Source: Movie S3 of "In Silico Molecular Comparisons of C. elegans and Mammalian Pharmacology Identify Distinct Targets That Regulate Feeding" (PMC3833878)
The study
The authors take compounds found in an earlier C. elegans screen, predict their targets by chemical similarity to known ligands, and test whether the compounds affect feeding. C. elegans feeds by contractions of a muscular pharynx (pumping), which move bacteria into the intestine.

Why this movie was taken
Pumping was usually counted by eye over 10 s, so longer recordings were made to check that short counts are representative. This one shows a worm treated with 10 µM D20, one of the compounds; companion movies show other compounds and a 0.1% DMSO control. Worms were grown for 3 days from the first larval stage with the compound and filmed as adults on a lawn of E. coli OP-50; they appear to be wild type, though the caption does not say so. Single-panel bright-field time-lapse, 120× magnification, no fluorescent marker. Stated acquisition is 20 images per second, but many frames in the file are repeats. The printed clock runs from 0 to about 63 s. No scale bar.

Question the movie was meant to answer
How often, and how regularly, does the pharynx contract over about a minute in a D20-treated worm?

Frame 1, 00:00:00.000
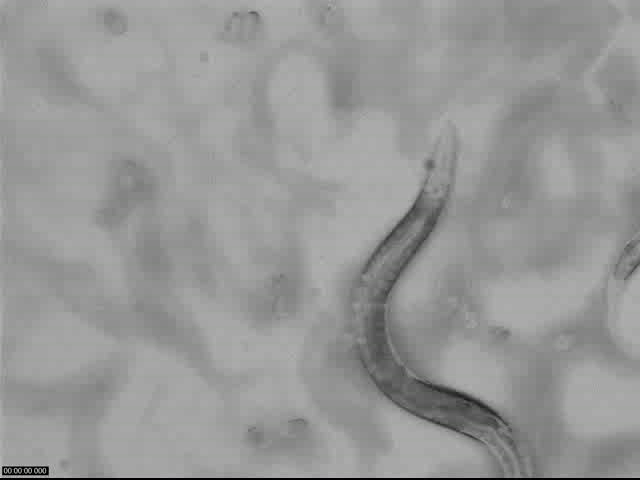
The system is the feeding apparatus of an adult *C. elegans*. The pharynx is a muscular tube in the head, made of corpus, isthmus and terminal bulb. In each pump, corpus and terminal bulb muscle contract almost together, opening the lumen to draw in bacteria and turning the grinder that crushes them; relaxation expels liquid and traps cells. Isthmus peristalsis, after roughly one pump in four, carries food back to the terminal bulb. From other work, the muscle generates its own rhythm but needs tonic acetylcholine to contract, cholinergic MC neurons entrain it at a fast rate and glutamatergic M3 neurons are inhibitory (PMC4791602), while serotonin promotes the roughly 4 to 5 pumps per second typical on food. The experiment asks whether D20, present throughout three days of growth, changes pump frequency or regularity.

Here the worm lies in a shallow S-bend on the bacterial lawn. Its intestine makes most of the trunk dark, probably through gut granules and contents. The pale tapering end within the field is probably the head, but the opposite end also pales before leaving view, and I cannot resolve a grinder to settle polarity. The body is well filled, with no gross collapse. One still cannot show pumping, which requires repeated grinder movements, and repeated frames could hide fast pumps.

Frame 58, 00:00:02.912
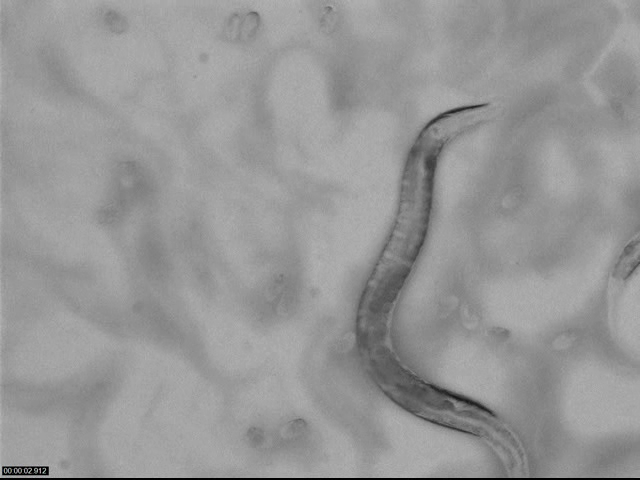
The worm is crawling slowly forward, pale end first, while that end bends to one side, straightens, then curves strongly the other way. The front of the dark intestine and a pale band in the mid-trunk both advance, and the body follows nearly the same curved track. This supports the earlier guess that the pale end is the head. From other work, such bends come from alternating contraction of dorsal and ventral body wall muscle, driven by head and ventral cord motor neurons, so D20 has not grossly paralysed that muscle here.

The pharynx occupies the pale region ahead of the intestine. A small dark mark just in front of the boundary travels with the head and is probably the grinder; a darker spot nearby stays put as the worm passes and is not part of it. I cannot identify a grinder stroke, and these widely spaced views would miss fast pumps, so neither rate nor arrest can be judged.

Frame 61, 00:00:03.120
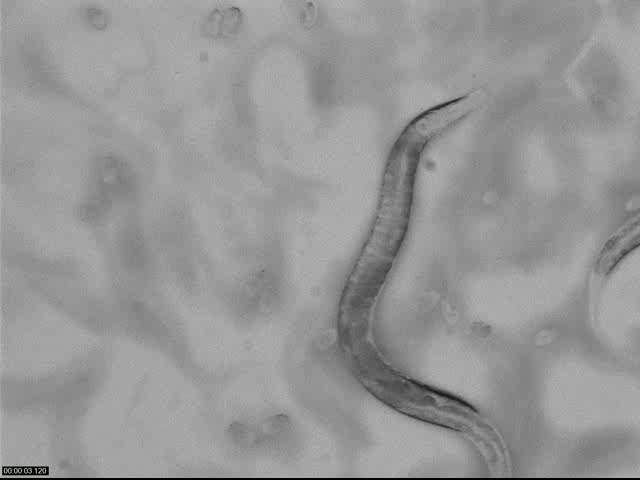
The worm keeps the same body posture while its head begins to unbend slightly, which suggests that the dorsoventral balance of head and neck muscle activity is shifting. Most of the apparent body displacement is not crawling, because the lawn and the neighbouring worm shift together with it, as when a plate is re-centred. Measured against the lawn, the front of the intestine advances only a little, so forward locomotion remains slow.

The terminal bulb is now somewhat clearer, as a pale rounded area with a small dark centre just ahead of the intestine; the centre moves with the head, strengthening its identification as the grinder. The darker spot noted earlier keeps its place while both worm and lawn move, so it belongs to the optics rather than the animal. At a typical on-food rate, 0.2 s would hold about one pump. The grinder's contrast varies slightly, but I cannot distinguish a stroke from blur, so pumping remains undetermined.

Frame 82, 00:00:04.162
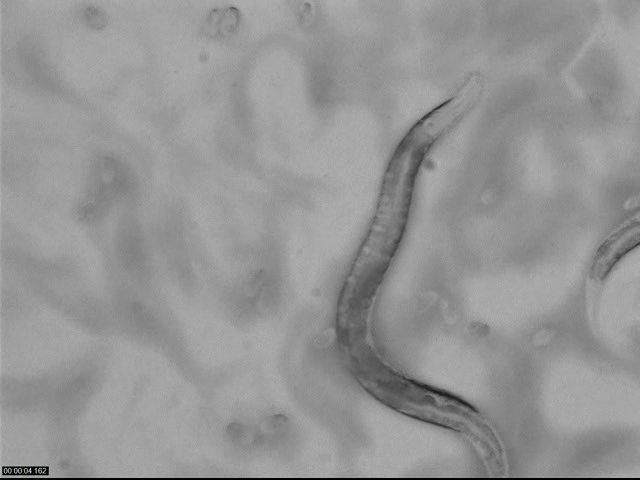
The worm has almost stopped crawling and now moves mainly its head. The trunk bends hold their place on the lawn, while the head straightens within about half a second, bends part way back toward its earlier side, then straightens again. This resembles the small exploratory head swings of a feeding worm. From other work, head motor neurons such as the RMDs and SMDs drive them through head and neck muscle, largely separately from the ventral cord circuit that propels the body. A near-stationary trunk with a mobile head therefore suggests a brief pause or dwelling on food rather than paralysis, though one second cannot separate these behavioural states.

The grinder stays at the centre of the terminal bulb and goes from faint to a distinct dark point, then becomes slightly smaller. Terminal bulb contraction could do this, but so could head roll or a focus change. I see no clear stroke and return, so neither pumping rate nor arrest is established.

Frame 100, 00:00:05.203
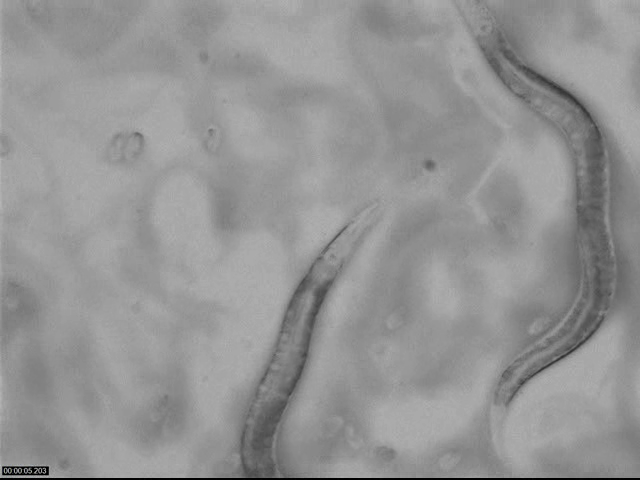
The worm stays paused on the lawn while its head makes only small movements. Measured against the oval bodies around it, probably laid eggs, the head tip and trunk bends keep almost the same place, so the large displacement is the plate being moved. With the stillness just before, this makes about two seconds of little forward progress. That fits dwelling on food slightly better, though a brief pause remains possible. The bends hold their shape without travelling along the trunk, suggesting that body wall muscle is keeping its tone while the propulsive wave is idle. A neighbouring worm, now mostly in view, also holds its place.

The pharynx is in a favourable position, with the terminal bulb a pale oval ahead of the intestine and the grinder small marks at its centre. At a typical on-food rate, one second would hold about four or five pumps, but I cannot follow the grinder through a stroke and return. Its small changes in appearance are no larger than motion blur would cause, so neither normal pumping nor arrest under D20 can be claimed.

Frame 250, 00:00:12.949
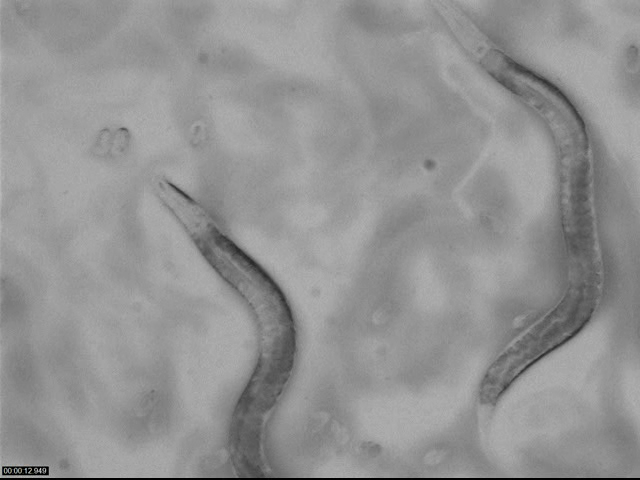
The worm backs up briefly, waits, then crawls forward in a new direction, so the pause ends in a small reorientation. Between about 5.7 and 6.8 s the grinder retreats roughly one and a third body widths relative to the nearby eggs, then nearly holds until about 9 s while the head keeps swinging. The head then swings to the opposite side and the anterior trunk follows into a deeper bend, advancing well past its starting point within about 3 s. In the last second the trunk nearly halts.

From other work, AVA-class interneurons and A-type motor neurons drive backing, while AVB and B-type neurons drive forward crawling. This switch suggests that both circuits still work after D20 exposure. Meanwhile the neighbouring worm draws the rear of its intestine forward in under a second, from about 10.8 s, and holds it there while its anterior trunk stays put. This looks like the posterior body contraction of the defecation cycle.

From about 10.5 s the crawling worm carries a dark streak in its corpus lumen that changes length, longer at 11.3 and 12.9 s and shorter between. It is probably a plug of bacteria in a lumen that opens and closes, which would mean pumping, but head swings and focus changes make these changes too irregular to count.

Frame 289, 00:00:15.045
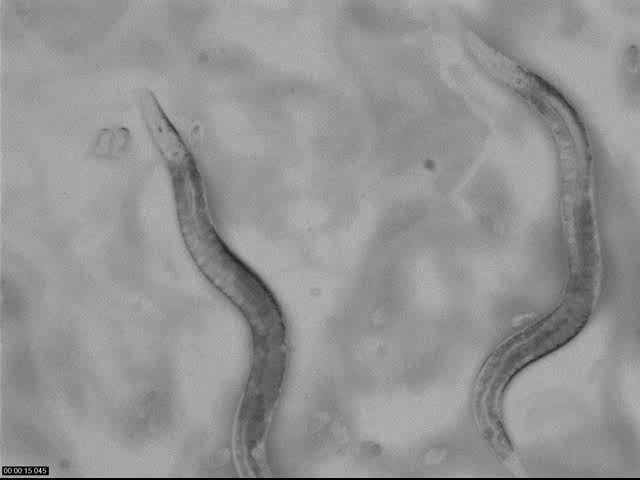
The worm beside the paired eggs resumes forward crawling after its near-halt. In about 2 s, its terminal bulb and the front of its intestine advance nearly two body widths past the fixed eggs. Its head swings toward the single egg, bends sharply back, then partly straightens, while the trunk slides through bends that stay nearly fixed on the lawn. Such backward passage of bends along the body fits alternating dorsal and ventral muscle activity, probably driven by the B-type neurons. The neighbouring worm's rear re-extends by about 14 s, as expected when a posterior contraction relaxes; it then backs up slowly, its terminal bulb withdrawing as its tail is pushed farther back, so the two animals are in different motor states.

Inside the crawling worm's corpus, the dark streak lengthens and shortens until about 14.4 s, then becomes a compact point that lies farther from the nose. A plug of bacteria gathered by the corpus and moved back would look like this, so feeding movements are likely, although head bending changes its apparent shape and I cannot count single contractions from it.

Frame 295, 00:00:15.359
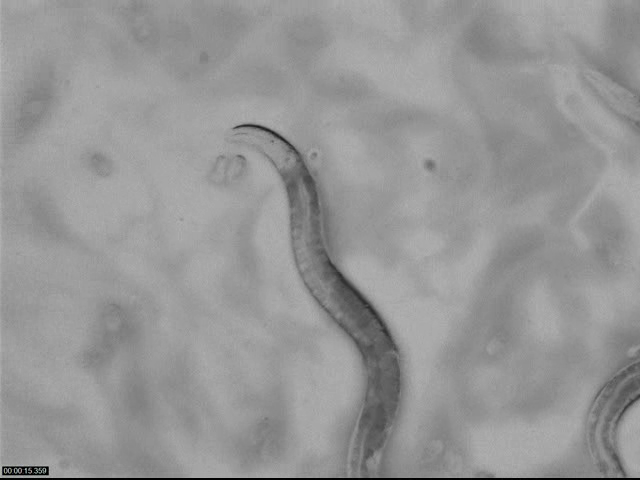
The worm keeps crawling forward while its head curls toward the paired eggs, probably as neck muscle on that inner side shortens and the opposite side relaxes. Over about 0.3 s the nose bends first, then the curve deepens into a hook. Meanwhile the front of the intestine advances roughly half a body width past the eggs and the trunk slides through bends that hold their place on the lawn. Head steering and body propulsion therefore run together here, unlike during the earlier pause. The neighbour barely moves relative to the lawn; most of the shift is the plate.

The dark point persists in the pharynx and lies somewhat closer to the grinder than when the interval began. That favours a plug of bacteria being passed back over a fixed feature of the lumen, although the head curl also changes apparent distance. At a normal rate about one pump would fit in this interval, but I see no clear grinder stroke and return. Views 0.1 s apart could miss one, so no pump can be counted here.

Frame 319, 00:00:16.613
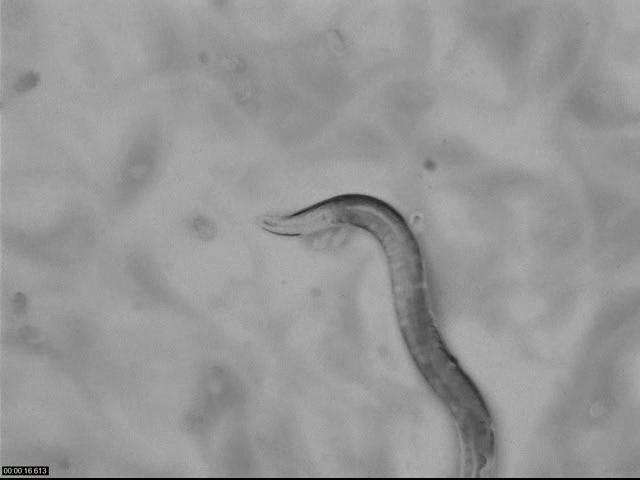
The worm keeps crawling forward while its head swings faster than its trunk bends. Measured against the eggs, the front of the intestine advances about one and a half body widths in 1.25 s, and the anterior trunk follows the head's path into a deep bend beside the single egg. Meanwhile the head straightens within about 0.4 s, bends down over the paired eggs, then reverses at the nose, leaving an S-shaped head and neck. Inner-side muscle shortening and opposite-side relaxation must therefore alternate within a few tenths of a second, probably driven by RMD and SMD neurons on top of the slower propulsive wave. D20 has not visibly slowed this fast head-muscle control.

The pharynx seems to clear one plug and take in another. The dark point nears the grinder and can no longer be seen by about 16.0 s, and from about 16.2 s a new dark streak appears just behind the nose and is drawn out by 16.6 s. This is probably bacteria passing to the terminal bulb and a fresh mouthful entering the corpus, though focus could hide the first plug. It suggests an active pharynx but gives no rate.

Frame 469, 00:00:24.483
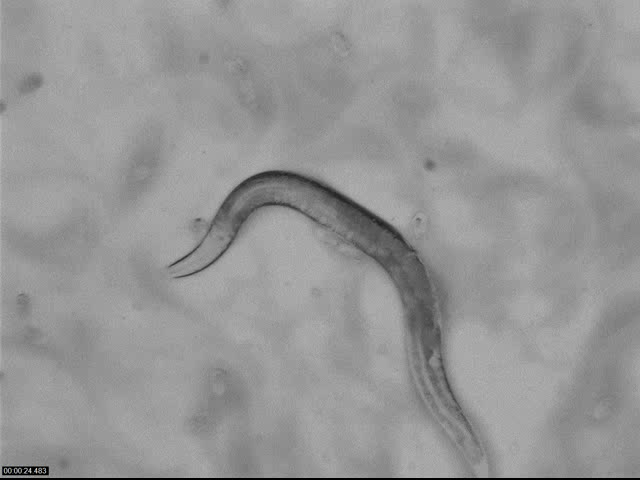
The worm makes another short reversal and reorients. It crawls forward until about 21 s, its head turned away from the paired eggs. By 21.9 s the front of the intestine has retreated about one and a half body widths, and by 23.2 s the head has swung to the other side. The anterior trunk follows, so the nose now points more than a right angle from its earlier heading.

This second back-and-turn episode suggests that backing and forward circuits still alternate under D20. It favours local dwelling on food a little more, though two reversals are few. The tapered tail now enters view behind the intestine, supporting the head-tail polarity assumed so far.

The pharynx is handling food throughout. The dark streak in the corpus repeatedly lengthens and shortens. At 20.2 s it is drawn out, and 0.1 s later it is a compact point farther back; the same happens at 21.3 to 21.4 s, and the point then stays just ahead of the terminal bulb while the worm backs up. A collapse this fast fits relaxation of the corpus after a pump, trapping the bacteria it drew in. These are probably single pumps, but between them head swings and focus hide the lumen, so their rate and regularity cannot be given here.

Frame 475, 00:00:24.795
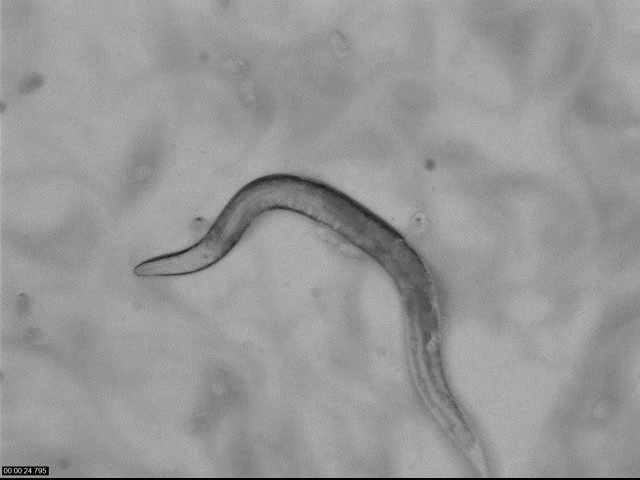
The worm is crawling forward again after its reorientation and starting a new bend at the head. In 0.3 s its trunk landmarks slide roughly a third to half a body width past the fixed eggs. The head, meanwhile, swings out of the curve of the anterior trunk and bends the opposite way, leaving an S-shaped neck. Muscle on the new inner side is probably shortening while the other side relaxes. From other work, such head bends can be passed back along the body as the next propulsive half-wave. The swing is quickest around the middle of the interval, then slows.

The nose first looks open-ended and then closes to a rounded tip. It has probably tilted back into focus, so this is not mouth opening.

The grinder, a small dark point in the terminal bulb, advances with the head and stays visible throughout. About one normal pump would fit here, but I see no clear stroke and return. With views 0.1 s apart, a brief contraction could be missed, so pumping remains undetermined.

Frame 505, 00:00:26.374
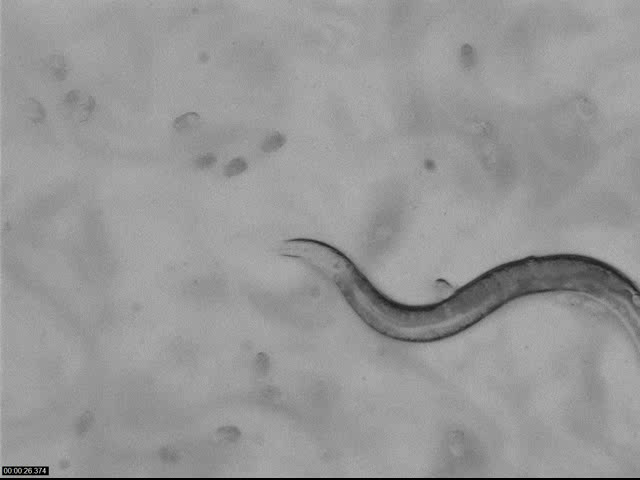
The worm passes its new head bend back along the body and uses it to push forward, which supports the earlier idea that a head bend can seed the next propulsive half-wave. The bend deepens first around the pharynx, then stays almost fixed beside the small round body on the lawn while the worm slides through it, so that by the end the anterior intestine fills it. Local dorsal and ventral muscle contraction therefore moves tailward in order, probably through B-type motor neurons with stretch feedback. The worm advances roughly two and a half to three body widths in 1.6 s, slowing in the last few tenths. By about 25.8 s the nose has already curled the opposite way, probably starting the next half-wave.

This coordinated cycle argues against gross body wall weakness under D20, but says nothing direct about pharyngeal muscle. The terminal bulb travels with the head and shows small dark marks, yet views 0.2 to 0.3 s apart reveal no traceable grinder stroke, so pumping remains undetermined.

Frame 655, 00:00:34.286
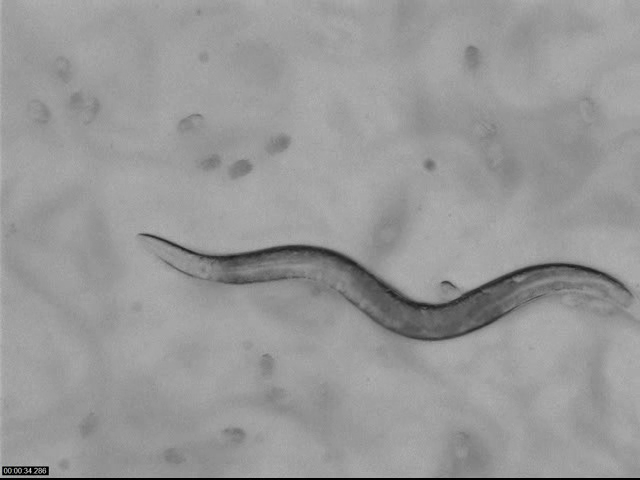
The worm has shifted from brisk forward crawling to slow, uneven progress. Against the fixed eggs, the front of its intestine advances about three body widths in 8 s, a distance it covered in under 2 s before. Most of this comes before about 30.4 s. The trunk then nearly halts until 32.9 s before moving on. Its bends stay beside the same lawn marks, so the body slides through them without weakening. The propulsive drive, probably from B-type motor neurons, therefore slows and restarts without loss of posture.

The head meanwhile keeps swinging to and fro, about once a second from 30 s onward, through the near-halt. Neck muscle on the two sides must therefore alternate while little thrust is made, which again fits dwelling on food, though no reversal is seen here.

The pharynx moves another plug. A dark mark appears behind the nose at about 30.7 s, swells or lengthens at intervals, most clearly near 31.6, 32.1 and 32.7 s, and works its way back until it fades just ahead of the terminal bulb at about 33.5 s. Such stepwise transport is probably bacteria carried along the corpus and isthmus. The swellings are too few and too variable to give a pump rate.

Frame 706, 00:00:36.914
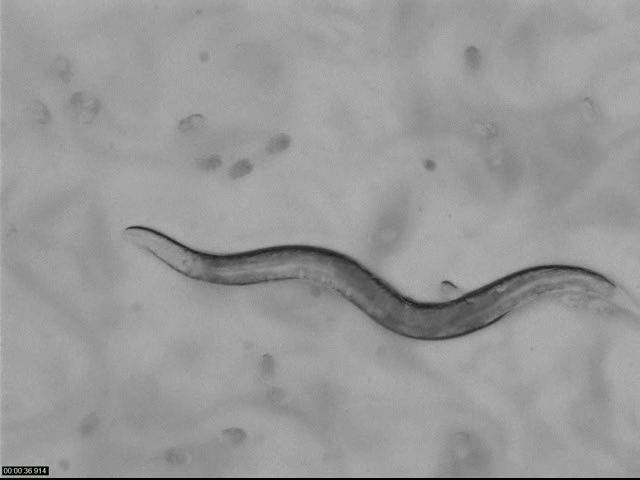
The worm is nearly stationary again and swings its head repeatedly while its trunk creeps forward. The head straightens, curls deeply toward the egg cluster by 35.2 s, opens by 35.7 s, then curls to the same side by 36.5 s and opens again within 0.4 s. Neck muscle on that side is therefore probably shortening and relaxing in cycles of about 1.3 s, driven by head motor neurons such as RMD and SMD. The intestine front and tail advance only about half a body width, and neither deep curl travels into the trunk. These are therefore local foraging swings rather than the start of propulsive half-waves, which strengthens the dwelling interpretation. The nose blurs at each deep curl, so it probably also tilts out of plane.

The terminal bulb stays steadier than the nose, and the grinder remains a dark central point in most views. It shows no clear stroke and return, but gaps of about 0.4 to 0.5 s could each hide two normal pumps, so pumping stays undetermined.

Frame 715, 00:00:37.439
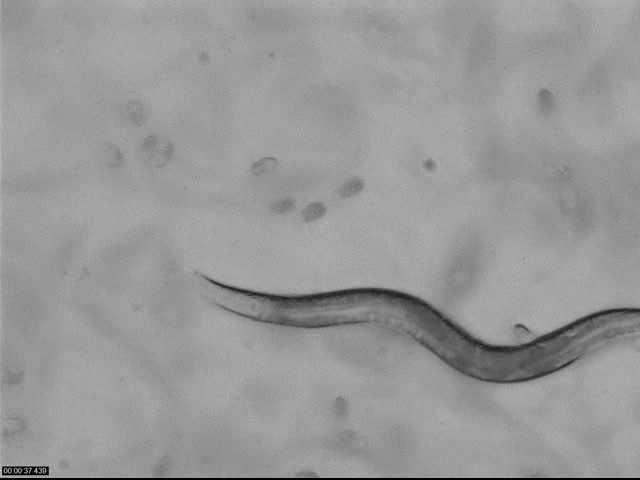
The worm keeps its trunk parked and continues its rhythmic head swinging. Relative to the eggs, its bends and the front of its intestine barely move over 0.5 s; the large displacement, which takes the tail out of view, is the plate shifting. The nose lies open, away from the egg cluster, until about 37.3 s, then begins to bend back toward it within roughly 0.1 s. Neck and head muscle on the egg-cluster side has probably relaxed and started to shorten again under head motor neuron control, without recruiting the trunk. This open phase comes about 1.3 s after the previous one, so the swings keep their earlier cycle and look like a sustained foraging rhythm.

The nose now looks open-ended, probably because it has tilted out of focus, and the grinder is no longer distinct. About two normal pumps would fit here, but neither their presence nor absence can be judged.

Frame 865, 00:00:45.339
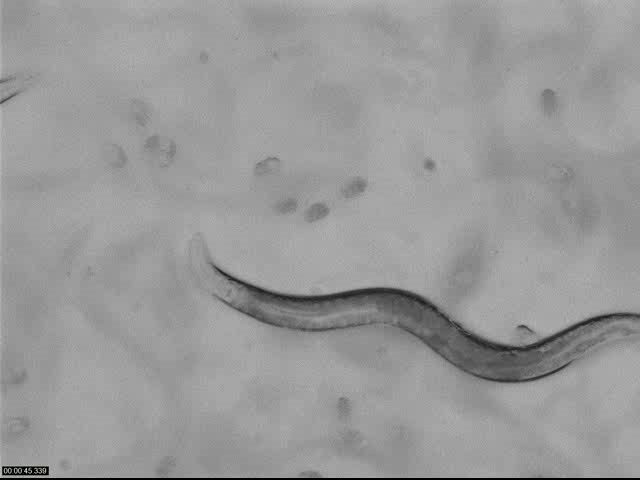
The worm continues its near-stationary behaviour but creeps forward very slowly, as if propulsion is turned down rather than off. Over 8 s the front of its intestine advances only about three-quarters of a body width past the fixed eggs, most of it after about 41 s. The trunk keeps its bends and slides through them, so body wall muscle is probably holding its tone under weak forward drive. This long slow spell further favours dwelling on food.

The head keeps swinging between a curl toward the egg cluster and a bend the other way, once every 1.0 to 1.6 s throughout, with the nose losing focus at each curl. Neck muscle on the two sides therefore alternates in a sustained foraging rhythm at about 0.8 cycles per second, probably under RMD and SMD control, while almost no bend is passed into the trunk.

The grinder stays visible as a dark point in the terminal bulb, moving with the head. Its small changes do not stand out from those the head swings cause, so pumping rate and regularity remain undetermined here. Another worm's pale tip appears and shifts back and forth at the edge of the field, too little of it to tell head from tail.

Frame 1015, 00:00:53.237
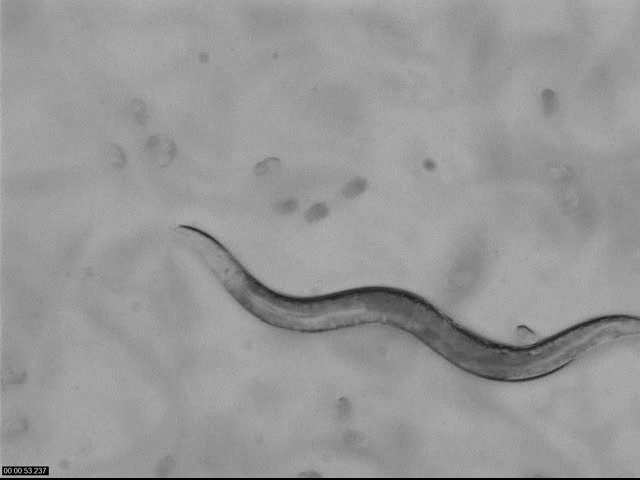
The pharynx is pumping, now with a rhythm that can be followed. From about 47.7 s a dark plug, probably bacteria, lies in the corpus behind the nose and alternates between a short spot and a longer streak. Its length varies at about 3.6 cycles per second up to about 52 s, with the clearest lengthenings 0.2 to 0.3 s apart between 49.6 and 51.9 s, and the terminal bulb around the grinder changes at the same 3.5 to 3.6 per second. This fits corpus and terminal bulb contracting together, as in a pump. A much faster true rhythm could look the same at 0.1 s steps, but would exceed normal pumping. From about 51.4 s the plug is a compact point that moves back toward the terminal bulb, still visible near 52.7 s and gone by 53.2 s, probably carried on through the isthmus.

The trunk stays parked, its bends holding beside the eggs for about 8 s. The head goes on swinging to both sides roughly every 1.2 s. Curvature meanwhile shifts back into the neck and anterior trunk, swinging the terminal bulb about two-thirds of a body width toward the eggs without producing crawling. Feeding and head steering therefore continue while propulsion is low, as in dwelling on food.

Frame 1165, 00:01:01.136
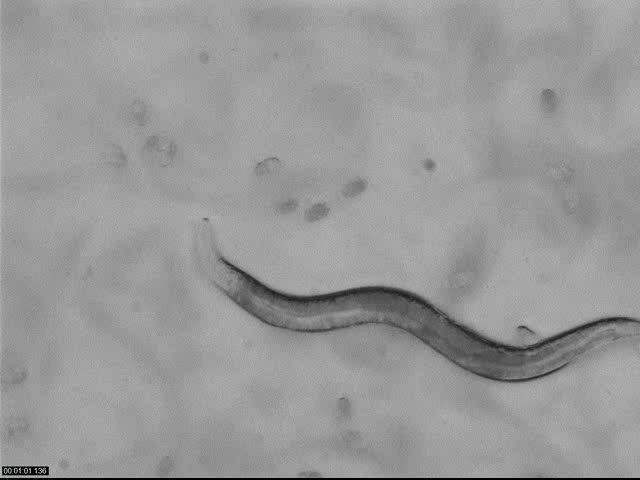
The worm stays parked and very probably runs the first two steps of the defecation cycle. From about 54.6 s the rear of its intestine is drawn forward by at least three-quarters of a body width in under a second, while the terminal bulb advances only about a third and the main trunk bends hold beside the eggs, so the rear has shortened. It stays drawn in until about 57 s and re-extends by about 59 s. At 58.4 to 58.9 s the terminal bulb pulls back sharply by half a body width, nearly 4 s after the start. From other work, intestinal calcium waves start this cycle about every 45 s; released protons contract the posterior muscle, and about 3 s later AVL and DVB drive the anterior contraction and expulsion (PMC9120479). The order and delay fit. I see no expulsion. If correct, D20 leaves this circuit working.

The head stops its swings from about 55 to 58.3 s and lies almost straight, then bends away from the eggs and back toward them. During this still period the terminal bulb keeps changing at about 3.5 per second, which suggests that pumping continues through the posterior contraction. Once the terminal bulb pulls back and the head swings again, the rhythm can no longer be followed, so a pause in pumping cannot be told from lost visibility.

